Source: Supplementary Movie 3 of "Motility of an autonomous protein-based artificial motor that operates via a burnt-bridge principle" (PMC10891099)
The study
The authors build the "Lawnmower", a 2.8 µm bead carrying many trypsin proteases that can bind and cut peptides on a surface. It is designed as a burnt-bridge ratchet: cutting should leave spent substrate behind. They track beads on flat peptide lawns, in microfabricated channels and on peptide-free control surfaces. There are no cells; this is an in vitro system in buffer.

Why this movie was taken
It is a close-up of one selected Lawnmower from a wider field of peptide channels (Supplementary Movie 2). Channels are 2.2 µm wide and 0.5 µm deep, with polymer resist walls and a silicon dioxide floor carrying the peptide; gravity helps hold the dense beads in them. Imaging is label-free brightfield using light reflected from the substrate, so grey levels report no fluorescent marker. Single panel, one vertical channel; beads appear as dark round spots. Imaged at 1 frame per s; the authors give playback as 50 frames per s. The file may contain repeated frames, so the total real time is uncertain. Scale bar 15 µm.

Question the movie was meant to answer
How does the position of a Lawnmower in a peptide channel behave over time?

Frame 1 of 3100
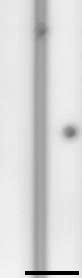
The Lawnmower is a synthetic motor with no cells, no ATP and no built-in front or back: a 2.8 µm bead whose many tethered trypsins bind and cut peptides grafted to the silica floor of a channel. Each bound trypsin briefly holds the bead to the lawn, and cutting turns its substrate into product that should bind it less well. Thermal motion then lets other trypsins engage nearby, and uncut peptide should be favoured over the spent patch. In principle this burnt-bridge bias rectifies diffusion, while the channel confines it to one axis, so that a cleaved wake behind the bead discourages reversal. The movie asks whether position along the track drifts, wanders or stalls.

At the start, one bead sits in the channel toward one end of the visible stretch, with more than 60 µm of track on its other side. A second bead lies about 8 µm from the channel axis, apparently on the resist, where little or no peptide is expected; if it stays there, it could serve as a rough reference for stage drift or flow. A single frame cannot show whether the channel bead is tethered, cutting or merely resting under gravity, and the peptides, cut or intact, are invisible in brightfield.

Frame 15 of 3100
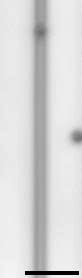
The bead on the resist is diffusing freely, while the Lawnmower in the channel makes only a brief excursion. The resist bead first shifts toward the channel, then turns away and ends about 2 µm from its start. That wandering is about what Brownian motion predicts for a bead this size near a wall over roughly 14 s, if each frame is 1 s, and suggests little adhesion where substrate should be scarce. It therefore cannot serve as the fixed reference I proposed. The channel walls stay put, so the stage is not drifting. The two beads move in opposite directions early on, so thermal motion dominates single steps. A weak shared flow or tilt is still present: in the wider field recorded at the same time, loose beads on the resist drift together by about 4 µm per 100 frames along each axis. This bead's net move has the same sense.

The Lawnmower moves just under 1 µm toward the nearer end of the track and then returns, with almost no net displacement. Loose trypsin–peptide tethers could allow such a fluctuation, but so could confined diffusion of an unbound bead. So far there is no sign of rectified, burnt-bridge motion, though the interval is too short to rule out a slow bias.

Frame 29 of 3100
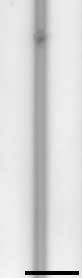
The Lawnmower now makes its first net displacement, travelling about 1.8 µm away from the nearer end and into the longer stretch of track. It is farther along at each sampled moment, by roughly 0.5 µm, then 0.6 µm, then 0.7 µm, and it stays centred between the walls, as gravity and the channel should ensure. This is the pattern expected if trypsins engage fresh peptide ahead while tethers behind are released. But a 2.8 µm bead diffusing near the floor should wander about 1 µm along one axis in 14 s (taking one frame per second), so a chance run by a weakly held bead explains it just as well. The motion does argue against firm, lasting attachment at one spot.

The resist bead leaves the view sideways, shifting about 2 µm or more within five frames, which fits the weak adhesion inferred earlier. A brief local flow remains possible, and with this bead gone there is no comparison for the Lawnmower's motion.

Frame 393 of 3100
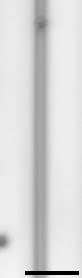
The Lawnmower gives up its earlier run and makes a long, steady retreat toward the nearer end, then wanders back and forth. It hovers until about frame 97, then covers just over 10 µm by frame 175, ending well beyond its starting point. On the way, at frame 139, it is darker, rounder and about 1 µm off-axis, so it briefly rides up onto a channel rim; it is back on the axis and paler by frame 145. It then reverses several times over a stretch of about 6 µm and ends about 4 µm from where it was at frame 29. The run in my last note therefore looks more like a chance fluctuation than ratcheting.

If trypsins had fully cleaved the track it covered, the spent wake should have discouraged this retreat. It also runs against the drift of other beads: in the wider field, nearly all mobile beads in parallel channels shift the opposite way over these frames. Probably too few peptides were cut, or too few trypsins were bound, to bias the bead. At one frame per second, typical shifts of roughly 3 µm per minute are close to free diffusion near a wall, so persistent tethering is not evident, and the hop onto the rim implies that no firm set of tethers held it there.

Another bead appears on the resist, some 60 µm down-track. It was absent at frame 332, so off-channel beads remain mobile, but its origin is unknown.

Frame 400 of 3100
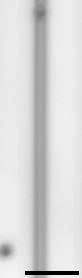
The Lawnmower moves back along track it has already visited, shifting about 3 µm toward the nearer end without leaving the channel. It re-enters ground that a complete burnt bridge should have made unfavourable, so the notes still point to back-and-forth wandering, with cleavage probably too sparse to bias it. The resist bead moves a similar distance, almost 3 µm, mostly in the opposite direction along the channel axis, while the walls stay put. That opposition argues against stage drift or a uniform flow, and favours independent Brownian motion of two weakly held beads.

Both shifts are large, two to three times the roughly 1.2 µm per axis that free diffusion gives in 7 s, so a few pictures may be unevenly spaced here. One frame per second is still a sound average. Loose beads on the resist in the wider field spread at about 0.09 µm² per frame, and the Lawnmower at about 0.1 µm² per frame along the track. At one frame per second that suits a 2.8 µm bead near a surface, whereas showing every picture twice would require diffusion faster than such a bead has even in open water. Comparisons with diffusion are therefore usable, although light, brief tethering remains possible.

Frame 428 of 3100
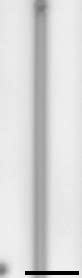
The Lawnmower keeps reversing rather than advancing. It moves about 2.4 µm to the limit of the visible track, comes back roughly 1.5 µm, hovers, then edges out again, for a net shift of just under 2 µm. Reversals this close together are not what a strongly rectified burnt bridge should give. Whether the outermost peptides were still intact is unknown, and this limit is the edge of the view, not necessarily the end of the channel.

The resist bead wanders farther, about 5 µm along the channel axis in the opposite net direction, jittering sideways by about 1 µm. During the Lawnmower's return both beads move the same way, so a brief flow could contribute to that step.

The Lawnmower's smaller range could reflect transient trypsin–peptide tethers. But a 2.8 µm sphere in this channel nearly touches floor and both rims at once, so added drag could also slow it. One short comparison cannot separate these.

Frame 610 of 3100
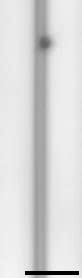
The Lawnmower makes its longest one-way run so far, then climbs out of the channel. It advances only 1.0 to 1.3 µm per sampled step at first, then about 2.3 µm and 6.3 µm, retracing most of its earlier track and ending slightly beyond it. Burnt bridges would not favour crossing spent ground, so cleavage there was probably sparse, or few trypsins were engaged. A shared drift is a good part of the explanation: in the wider field, most mobile beads in parallel channels move the same way over the last 300 frames, by nearly 8 µm on average, about as far as this one, and loose resist beads drift the same way. Tether loss or chance could add to the late speed-up.

By frame 610 the Lawnmower has backed up about 2 µm and sits about 1.5 µm off-axis, over one wall. A sphere this wide cannot do that while seated on the floor. It also looks darker, like the earlier resist bead and like its own brief climb at frame 139, so it has probably risen onto the rim, largely out of its trypsins' reach of the floor peptides. No second bead is near it in the frames around the climb, so this is the same bead, and gravity's confinement is not absolute.

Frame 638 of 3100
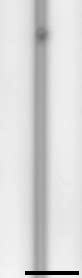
The Lawnmower drops back into the channel, probably because gravity pulls it off the rim. By frame 619 it has moved more than 1 µm sideways onto the axis and is paler again, as it was when seated earlier. This supports my reading that it had briefly climbed the wall. If the bead's density is about 1.4 to 1.6 g/cm³, lifting it 0.5 µm to the rim costs roughly 5 to 8 kT, so climbing should be rare and falling back needs no proteolysis.

During re-entry it also moves nearly 2 µm toward the nearer end. It then barely shifts until frame 624, gains about 0.7 µm in the same direction and then hovers. Trypsins can reach floor peptides again, so new tethers could explain this slowing, but so could drag from the floor and both rims. This ground has been crossed before, and the motion shows no burnt-bridge bias.

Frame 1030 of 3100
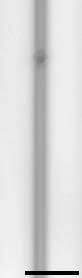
The Lawnmower goes on wandering within the channel, with large reversals and no sustained direction until the very end. It moves about 4 µm away from the nearer end by frame 703, returns about 10 µm by frame 781, and recovers to near its earlier outer limit by about frame 980. It then drops back more than 4 µm by frame 1003 and rushes out again by more than 7 µm within about 25 frames, ending more than 6 µm from where it was at frame 638. It stays within about 1 µm of the channel axis, and its brief darker, off-axis moment near frame 919 suggests only a partial rise up a rim, so gravity and the walls keep it mostly within reach of the floor peptides.

Almost all of this travel crosses track visited before, where cleavage should weaken the drive, and the late reversal and dash over the same few micrometres show no barrier from spent substrate. Only about the last 2 µm lies beyond the bead's earlier range, where fresh peptide might help.

Typical shifts of 3 to 5 µm per 65 frames are near free diffusion at one frame per second, leaving light, transient tethering possible. Other mobile beads in the wider field still drift the same way, by about 5 to 6 µm over these frames, which could account for much of the net shift.

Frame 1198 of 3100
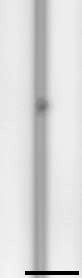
The Lawnmower goes on into track it had not occupied before, ending about 13 µm farther from the nearer end. Unlike its earlier runs over ground already crossed, this is what a burnt bridge should favour, with uncut peptide ahead and partly spent substrate behind. The advance is not steady, however. The bead gains about 8 µm to frame 1111, falls back about 5 µm by frame 1129, recovers most of that by frame 1171, and then gains another 6 µm by frame 1201. It re-enters newly crossed track as easily as it left it, so a strong spent wake is not evident, and it is not held in place during this middle stretch.

Over these frames other mobile beads in the wider field drift the same way by only about 1 µm on average, so a uniform flow does not account for the advance. A random walk at this bead's own rate would spread about 6 µm, so 13 µm is unusual but not extreme. At frame 1189 the bead is darker and about 1 µm off-axis, back near the axis at 1195, and slightly darker again at the end. It therefore rides up a rim briefly, with fewer trypsins in reach, which would favour passive movement during the last gain.

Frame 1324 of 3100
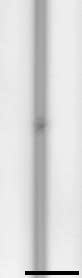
The Lawnmower first alternates between two nearby stretches of the channel, then resumes travel into track it had not occupied at any earlier sampled moment. It reverses four times, by 2 to 3 µm each, then takes successive gains of roughly 2, 4 and 2.5 µm, for a net 5.6 µm farther from the nearer end. Such easy retreats over ground just crossed show no strong spent wake behind it. The later run fits trypsins finding uncut peptide ahead, but each shift is only about as large as, or up to twice, typical free diffusion over 21 s (at one frame per second), so three in one direction need no ratchet.

The bead is paler and nearer the axis by frame 1219, so any ride up the rim in my last note was brief. Seated again, its trypsins can reach the floor, yet it is not visibly held. Another bead appears at the edge of the view only at frame 1261, too briefly to test for flow.

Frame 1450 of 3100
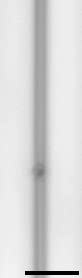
The Lawnmower keeps advancing into track it had not occupied at any earlier sampled moment, moving nearly 13 µm farther from the nearer end. It gains about 5 µm, then 3, hovers within roughly 1 µm until frame 1408, jumps about 5 µm more by frame 1429 and then almost stops. It stays near the axis, so its trypsins should reach floor peptides throughout. The pauses could be spells of tethering that end when peptides are cut or bonds let go, or ordinary chance in a drifting bead.

Since frame 1030 the bead has gone about 31 µm, roughly three times the 9 to 10 µm spread of a random walk built from its own short steps. A shared flow does not explain it, because mobile beads in parallel channels of the wider field move the same way by only about 3 µm on average over these frames. Fresh peptide ahead could explain why it now persists after wandering over used track. The case is still weak, though. The bead was selected, the stretch is picked out because it is long, and beads in separately filmed peptide-free channels also make runs of about 20 to 34 µm over a similar number of frames. Long runs therefore do not require proteolysis.

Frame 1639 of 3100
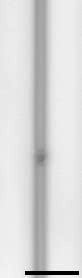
The Lawnmower's long advance stalls and then partly reverses. It pushes about 3 µm farther by frame 1477, retreats 5 µm by frame 1525, goes out again to about the same limit by frame 1561, and then backs up nearly 8 µm with small hesitations, ending almost 4 µm nearer the end it started from than at frame 1450. It stays within the channel, so trypsins should still reach the floor peptides.

This weakens the case for bias I made at frame 1450: a strong spent wake should resist retreat, yet the bead passes back and forth over newly crossed track with ease. Its shifts match free diffusion at one frame per second, so it is probably wandering, with no long-lived hold evident. It keeps within about 0.1 µm at the sampled moments from frame 1531 to 1549, which could be a short tether, but lulls this brief are no commoner here than a random walk of the same steps would give.

A weak ratchet survives as a possibility. The bead backs into track it crossed in its roughly 5 µm jump before frame 1429, where its trypsins may have left many peptides uncut.

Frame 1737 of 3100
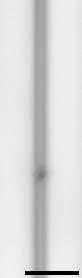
The Lawnmower turns round again and recovers the ground it had just lost, moving nearly 5 µm away from the end it started from. It advances about 2 µm, slips back roughly 1 µm by frame 1672, regains that, then makes three more gains of about 0.5 to 1 µm. This brings it back to about where it was at frame 1450, roughly 2.5 µm short of the farthest point it reached near frames 1477 and 1561.

This part of the track has now been crossed at least three times, so fresh peptide is unlikely to be plentiful there. The easy passage both ways suggests patchy cleavage with little directional bias. A net pull toward less-cut peptide farther along could favour the return, but both the individual shifts and the total fit free diffusion at one frame per second. The small, same-direction late gains might be slowed by brief trypsin tethers, though chance would do. The bead stays seated near the axis. Whether it now persists into unvisited track would be a better test.

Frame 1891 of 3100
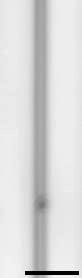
The Lawnmower passes the test I set at frame 1737: it moves on into unvisited track and ends about 8 µm farther from the end it started from. Near its old limit it goes out and back by about 2 µm more than once, falling to its lowest point at frame 1789. It then gains about 4.5 µm, crossing into unvisited ground by about frame 1813. There it does not settle: it slips back, darts 4 µm outward to frame 1843, returns more than 2 µm by frame 1849, and then climbs steadily by another 3.5 µm. So in the first newly reached stretch, where trypsins should find abundant intact peptide, no firm hold is seen, and any tethers are brief or few.

The advance is compatible with a weak bias but does not establish one. A random walk built from these same steps would spread about 6 µm, so 8 µm is unremarkable, and other mobile beads in the wider field drift the same way by about 1 µm per 100 frames over this period. The bead stays near the axis, with floor peptides probably in reach.

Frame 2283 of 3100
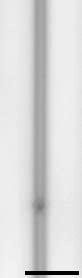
The Lawnmower backs up about 2 µm, returns, and then stops, in its first long, clear arrest. The reversal lasts until frame 1933; by frame 1951 the bead is back where it was about frame 1900, and to frame 2283 it then stays within about half a micrometre along the track. The hold tightens by stages. Until about frame 2065 the bead still jitters by a few tenths of a micrometre along and across the track, and afterwards it settles slightly to one side and barely moves. Its brief darker moments, which I read as small rises off the floor, also cease. Its own earlier wandering would have carried it several micrometres in this time, and other beads in the wider field keep moving, so neither chance nor repeated pictures explains the stop.

Something is therefore holding it. The gradual tightening suits more and more trypsins engaging the less-cut peptide here, so that cutting or release of any one leaves others attached. Beads in separately filmed peptide-free channels never stay this still for more than about 50 frames, whereas several in the peptide channels hold for hundreds. That favours adhesion that needs the peptide surface over wedging by channel shape alone. But active trypsin should eventually clear its own tethers, so a hold this long could instead mean slow cleavage, inactive enzyme, nonspecific sticking, which does fix one bead to bare resist in the wider field, or a local wall defect. The arrest shows strong attachment, not directional drive.

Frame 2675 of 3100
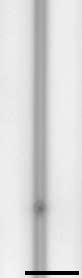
The Lawnmower stays arrested for most of this interval, then loosens slightly near the end. Its position holds to within about 0.2 µm at every sampled moment to frame 2610, where its earlier wandering would have carried it several micrometres per sampling step. By frame 2675 it has moved about 0.6 µm away from the end it started from, still on the channel axis, and it looks darker and rounder.

The small step could mean that some trypsin–peptide tethers were cut or let go and the bead rolled or shifted until others caught it, moving toward less-cut peptide as a burnt bridge should favour. One step has an even chance of going that way, so it is weak evidence for direction. A wedged or nonspecifically stuck bead slipping would look the same. The altered appearance probably reflects a small change in height, though a focus shift cannot be excluded. So far this looks like partial loosening, because free diffusion has not resumed.

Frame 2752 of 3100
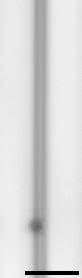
The Lawnmower breaks out of its long arrest and moves about 5 µm farther into track it had not occupied before. Release begins at once: by frame 2683 the bead has gone about 1.7 µm out from where it was held, and by frame 2689 it is back within about half a micrometre of that site. It then leaves for good, reaching about 4 µm beyond it by frame 2701, slips back nearly 2 µm by frame 2719, and works outward again. The loosening I saw at frame 2675 was therefore the start of release, and the hold was reversible. Cutting or unbinding of the last few trypsin–peptide tethers would explain a sudden escape after so long a wait, but so would a nonspecific bond giving way. The return at frame 2689 without recapture suggests that the site itself was no longer as sticky, as a cleared patch would be, though one pass proves little.

The direction is the one a burnt bridge favours, though a single escape could go either way by chance. Once free, its shifts are those of ordinary diffusion, as before the arrest. By frame 2752 the bead is darker and has just been as much as 2 µm off-axis, so it has ridden up a rim again, where fewer trypsins can reach the floor peptides. The bead that was held so long is now held by little or nothing.

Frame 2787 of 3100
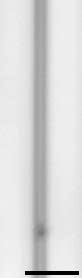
The Lawnmower drops back off the rim and returns to ordinary wandering, so release from the long arrest has left it mobile. By frame 2758 it is paler and back on the channel axis, as when seated before, which supports a brief climb in my last note. Gravity is enough to explain the fall, and it puts more trypsins within reach of floor peptides.

Along the track it edges out about 0.5 µm, slips back nearly 2 µm by frame 2769, regains over 1 µm, pauses until frame 2781, then gains about 1.5 µm. The net advance is also about 1.5 µm, ending just beyond its previous farthest sampled position.

These shifts match free diffusion at one frame per second. Sparse intact peptide ahead might favour the outward net step, but the retreat shows no strong barrier from spent substrate. The pause could be a short tether or chance. Re-entering the channel has not restored the firm hold, so that attachment probably depended on local conditions or a rare binding event.

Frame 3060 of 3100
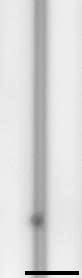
The Lawnmower turns back after exploring unvisited track, again wandering with no visible burnt-bridge barrier. It swings by 2 to 3 µm either way to frame 2839, and at frame 2797 it is darker and about 1 µm off-axis, so it briefly rides up a rim before reseating by frame 2803. It then advances about 6 µm to a new limit near frame 2929. From there it retreats almost 9 µm in under 50 frames and goes on jittering, ending some 3 µm behind where it was at frame 2787.

That retreat crosses the track it had just entered and part of its escape path from the long arrest. Cleavage there was probably too patchy for spent substrate to stop it. Most shifts, about 3 µm per 45 frames, match free diffusion at one frame per second; the fast retreat is nearly three times that, an unusual stretch, and it runs in the direction a burnt bridge should oppose. Any tethers are probably brief or few, since the bead neither slows nor sticks on newly reached peptide.

By frame 3060 the bead is darker and nearly 1 µm off-axis, so it has probably started up a rim again, leaving fewer trypsins in reach of the floor peptides.

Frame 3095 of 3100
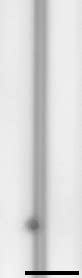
The Lawnmower leaves the channel floor and climbs onto the resist, after first dropping back from its earlier lean on the rim. By frame 3066 it is on the axis and about 2 µm farther from its starting end. It then drifts back by small steps, about 1.8 µm in all by frame 3089, as free diffusion or brief trypsin tethers would allow. By frame 3095 it is darker and lies nearly 2 µm off-axis, its centre beyond the wall, so its trypsins can hardly reach floor peptides. No firm set of tethers can have held it in those last frames. Repeated climbs suggest a barrier near the low end of my 5–8 kT estimate.

Overall, the bead ends about 53 µm from its start, over twice the free-diffusion spread for the time it was mobile. Two comparisons weaken that as evidence for a motor. Mobile beads in the wider field drifted the same way by about 30 µm or more on average over the movie, mostly in its first two thirds, with loose beads on the resist sharing that drift early on. And one bead in a peptide-free channel travelled about 70 µm in a recording of similar length. With easy reversals, one long arrest and a selected bead, weak burnt-bridge bias remains possible but unproven.

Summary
The Lawnmower is a bead whose many trypsins bind and cut peptides on the channel floor. Thermal motion moves it; spent substrate behind should bias it toward intact peptide, while gravity and walls keep it near one axis. Times are frame numbers; one frame per second fits the diffusion of loose beads. Until about frame 1030 it mostly wandered, retreating more than 10 µm by frame 175, reversing over used track and touching the near edge of the view around frame 409. From 1030 to 1450 it advanced about 31 µm, with setbacks, much of it through unvisited track. It then stalled, backed up and advanced again by 1891. It was captured by 1951, held ever more tightly, began to loosen at about 2675 and had escaped by 2695. Wandering resumed, including a 9 µm retreat after 2929. It rode up a rim several times, at 139, 610, 1189, 2749 and 2797, and by 3095 had climbed onto the resist, about 53 µm from its start. Peptides, cutting and tethers are invisible, so their roles are inferred.

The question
The movie answers clearly for this one bead: its position changes irregularly, through back-and-forth wandering, long runs and one prolonged arrest, with a large net displacement in one direction. Compare frames 1, 428, 1324, 2283 and 3095. It does not show whether proteolysis drives the displacement. The net distance is over twice the free-diffusion spread, and the run from 1030 to 1450 is about three times its own. But other mobile beads in the wider field drifted the same way, by about 30 µm or more on average, with loose resist beads sharing the early drift. In separately filmed peptide-free channels one bead travelled about 70 µm, and others made runs as long as this one's. While mobile, the Lawnmower spreads at about 0.1 µm² per s, close to the 0.12 of those peptide-free beads, so it is tethered little if at all. A weak bias remains possible. Theory for a polyvalent hub finds that both too slow and too fast cutting stall a ratchet [PMC9228586], and the authors' claims rest on many beads, not this one.

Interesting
First, the bead was held for about 720 frames, from 1951 to 2671, then released. The hold tightened over its first 100 frames or so, and the small rises off the floor that marked its mobile phases stopped. I am confident of the arrest, less so of its cause. Peptide-free beads never stayed put for more than about 50 frames, while several in the peptide channels held for hundreds, which favours peptide-dependent adhesion; nonspecific sticking or a defect remains possible. Adding trypsin inhibitor or soluble competing peptide during arrests, and mapping whether they recur at the same sites, would separate these.

Second, the same bead repeatedly left the floor and returned, apart from the final climb, after which the wider recording shows it back in the channel within about 100 frames. I am confident of these excursions. They imply a low barrier and intermittent enzyme access. Three-dimensional tracking in deeper channels would test this.

Third, many beads share a slow drift toward the far end, strongest in the first 600 frames and almost gone during the arrest. A slight tilt or flow is the likely cause, because loose beads on the resist drift too. It must be subtracted before any burnt-bridge bias is claimed. Testing should use resist-bead or flow tracers as references, with pre-cleaved tracks and inactive-trypsin beads on the same chip.

